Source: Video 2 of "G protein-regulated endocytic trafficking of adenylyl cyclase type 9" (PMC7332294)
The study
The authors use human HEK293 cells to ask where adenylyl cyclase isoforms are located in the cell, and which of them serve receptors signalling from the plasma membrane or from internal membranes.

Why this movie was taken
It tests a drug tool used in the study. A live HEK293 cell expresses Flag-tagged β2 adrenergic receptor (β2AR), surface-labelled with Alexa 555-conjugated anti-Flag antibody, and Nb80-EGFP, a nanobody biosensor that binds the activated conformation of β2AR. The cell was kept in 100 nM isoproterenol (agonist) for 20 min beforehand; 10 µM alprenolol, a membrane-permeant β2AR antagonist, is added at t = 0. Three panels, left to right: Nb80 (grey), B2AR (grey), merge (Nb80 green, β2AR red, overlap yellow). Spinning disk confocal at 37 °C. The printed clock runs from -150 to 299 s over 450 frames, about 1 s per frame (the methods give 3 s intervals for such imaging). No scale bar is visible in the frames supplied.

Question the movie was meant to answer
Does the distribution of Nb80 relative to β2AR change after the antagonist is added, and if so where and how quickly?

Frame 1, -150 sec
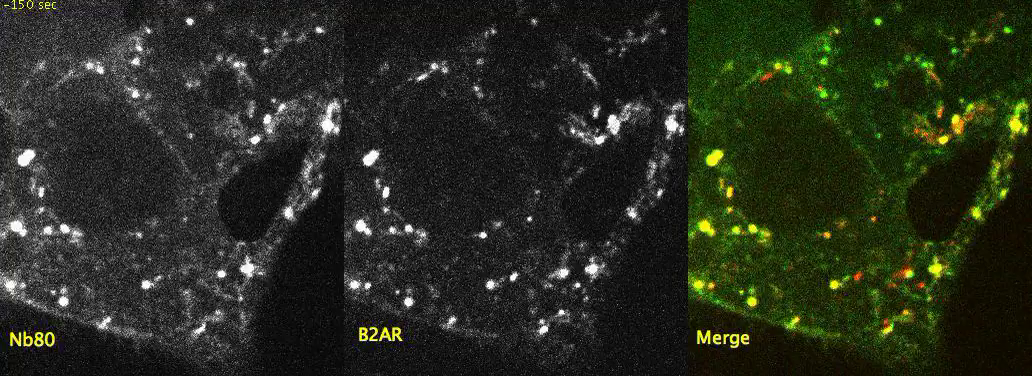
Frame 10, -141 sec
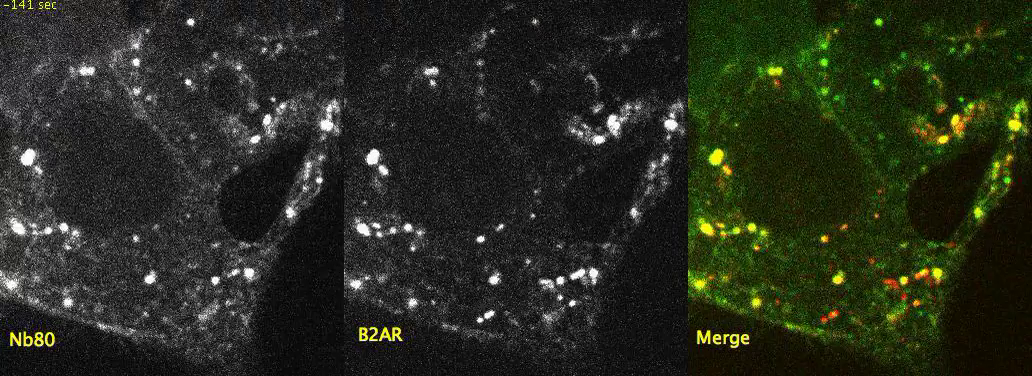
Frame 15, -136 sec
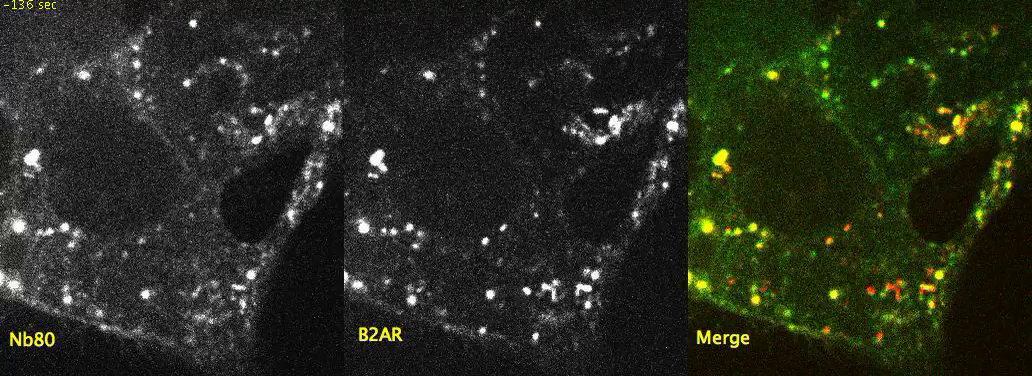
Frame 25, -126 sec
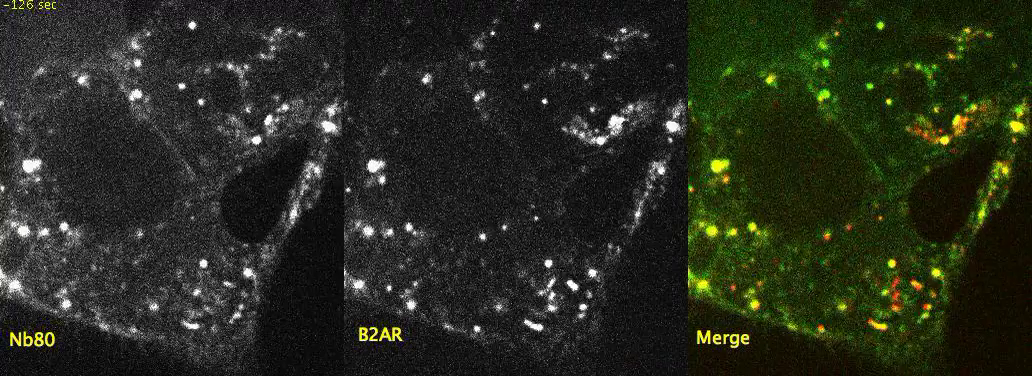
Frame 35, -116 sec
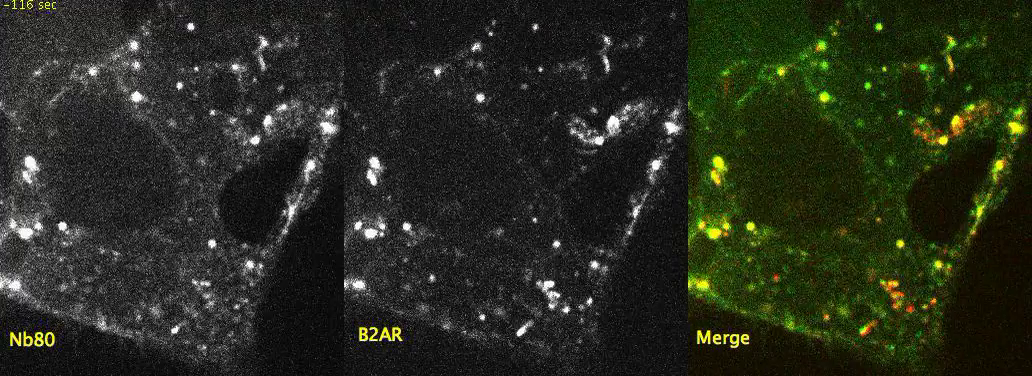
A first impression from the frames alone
A large, stationary β2AR compartment is Nb80-poor before the drug and has Nb80-rich spots fixed beside it. Frames: this mass keeps roughly the same shape and place throughout. The merge shows receptor dominating its body, while two or so adjacent spots stay strong in both signals even at the end. The notes discuss Nb80-poor mobile carriers but not this structure. It hardly moves, so delay between channel exposures cannot cause the mismatch. Inference: it may be a recycling, late endosomal or Golgi-near store where receptor is inactive, arrestin-bound, enclosed in intraluminal vesicles, or carries antibody no longer on intact receptor.

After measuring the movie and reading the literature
Stationary receptor cluster binds less of the activity sensor
In one cell of one movie, four of nine spots in a long-lived cluster of adrenergic receptors carried unusually little of a sensor for active receptors while none of 37 other long-lived spots did, yet the cluster still lost about a third of that sensor after a blocking drug.

What cannot be tested comes first: no organelle marker was imaged, there is one cluster in one cell, and no untreated control spans the same time. The identity of the structure and the cause of its low sensor signal are therefore open.

What is seen is this. After twenty minutes of agonist, a curved receptor-dense cluster sits in the neighbouring cell above the dark gap. It drifts about 9 pixels, but once registered its pattern correlates 0.75 with itself after 300 s, against 0.18 for the left endosomes and zero for the mobile carriers. The right strip, at 0.63, is nearly as stable.

Four of its nine spots are Nb80-poor before drug (ratio 0.25-0.54), against 0 of 37 other persistent receptor spots in the frame (lowest 0.73). The other five are ordinary. The contrast holds in pixels that almost never clip (0.61-0.65 against 0.67-1.19 elsewhere), and panels align to half a pixel. Against this, the difference vanishes from the lower region in the dimmest brightness bin, and transient Nb80-poor carriers are common there: 29% of bright detections.

The first reader's resistant spots are not shown. Both are clipped in about 40% of central pixel-frames; their halos lose 25-41% and a third Nb80-rich spot fades openly. The body also responds. With every pixel within 9 pixels of the Nb80-rich spots removed, its ratio is steady before drug (0.49, 0.48), 0.50 at 15-60 s, and 0.34 at the end, while receptor stays constant. I infer that some receptor there was active and reachable from the cytosol, which argues against a wholly sealed or receptor-free body. Two of four tracked body peaks did not fall, so a mixed structure remains likely enough to keep.

My reading, at about 45%, is a sorting or recycling cluster with ordinary Nb80-positive endosomes lodged in it. A late endosome or lysosome is the main rival (25%); axial colour offset cannot be excluded. Limiting Nb80 is less likely, because equally receptor-rich spots in the same cluster are well labelled.

It did not repeat in the one testable movie: Video 3's red-only cluster lies in a cell with hardly any Nb80. The paper reports only reversal of Nb80, and Figure 6 has no ratios. The nearest paper opened shows an active-Gs sensor on only some LHR endosomes; the founding Nb80 paper could not be read. This is a single, unlabelled case of known endosomal heterogeneity.

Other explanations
1) Late endosome/lysosome, receptor partly intraluminal or labelled antibody retained after receptor loss: ~25%. For: two body peaks show no Nb80 fall, residual ratio ~0.3. Against: body as a whole falls ~30% after excluding neighbours. Cannot be excluded for part of the body.
2) Nb80 limiting in this cell: ~10%. For: neighbour cytosol is dimmer in Nb80 (35 against 59, outside 14). Against: 5 of 9 spots within the same mass are ordinary, including ones as bright in receptor.
3) Focus or display: ~15%. Clipping explains the apparent resistance of A and B. It does not explain the poor body, since red clipping raises the ratio and unclipped pixels agree. Panels align to 0.5 px; best shift in the mass is 1 px with trivial gain. Axial colour offset is untestable in one plane; rival to keep.
4) Receptor occupied by arrestin or G protein instead of Nb80: ~5%, untestable here.
5) Cluster in a cell lacking Nb80, as in Video 3: rejected, since A-C are strongly Nb80-positive.

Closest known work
Nearest by idea: PMC5732320 (opened at passages). A sensor of active Gs, Nb37, labels only a proportion of LHR endosomes and a sub-domain within them. Same: unequal active-state labelling among receptor endosomes. Different: LHR, Gs sensor, very early endosomes.
PMC3695668 (opened at passages): β1AR in COS-1 reaches a perinuclear TfR-positive recycling endosome after 30 min isoproterenol; no activity sensor.
PMC12663142 (opened at passages): Gs reaches Rab7/Rab11 endosomes with partial β2AR overlap in HEK293.
PMC11548881 (opened at passages): vesicle-to-vesicle variability in G protein on β2AR vesicles; no Nb80 in the passages read.
PMC9559200 (review, opened at passages): Nb80-GFP on surface, endosomes and Golgi.
PMC13031922 (opened, no match for Nb80 or heterogeneity).
Irannejad 2013, the founding Nb80 paper, could not be read, so prior reports of Nb80-negative receptor there are unchecked.
Left as new: only that one persistent β2AR cluster has Nb80-poor lobes abutting Nb80-positive spots.

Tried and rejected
Rejected as causes of the poor body: panel misregistration, exposure delay (immobile), clipping, a cell without Nb80. Rejected as the cause of the body's Nb80 fall: spill from adjoining bright spots and choice of background, receptor bleaching. Rejected as a claim: drug resistance of spots A and B. Repeated frames: none. Not possible: marker identity, axial colour offset, untreated time control, a second cluster. Scripts 18 and 37 returned nothing and were rerun as 22, 23 and 38. Searches for the recycling-tubule (Bowman) and Nb80 Golgi papers found no direct match.

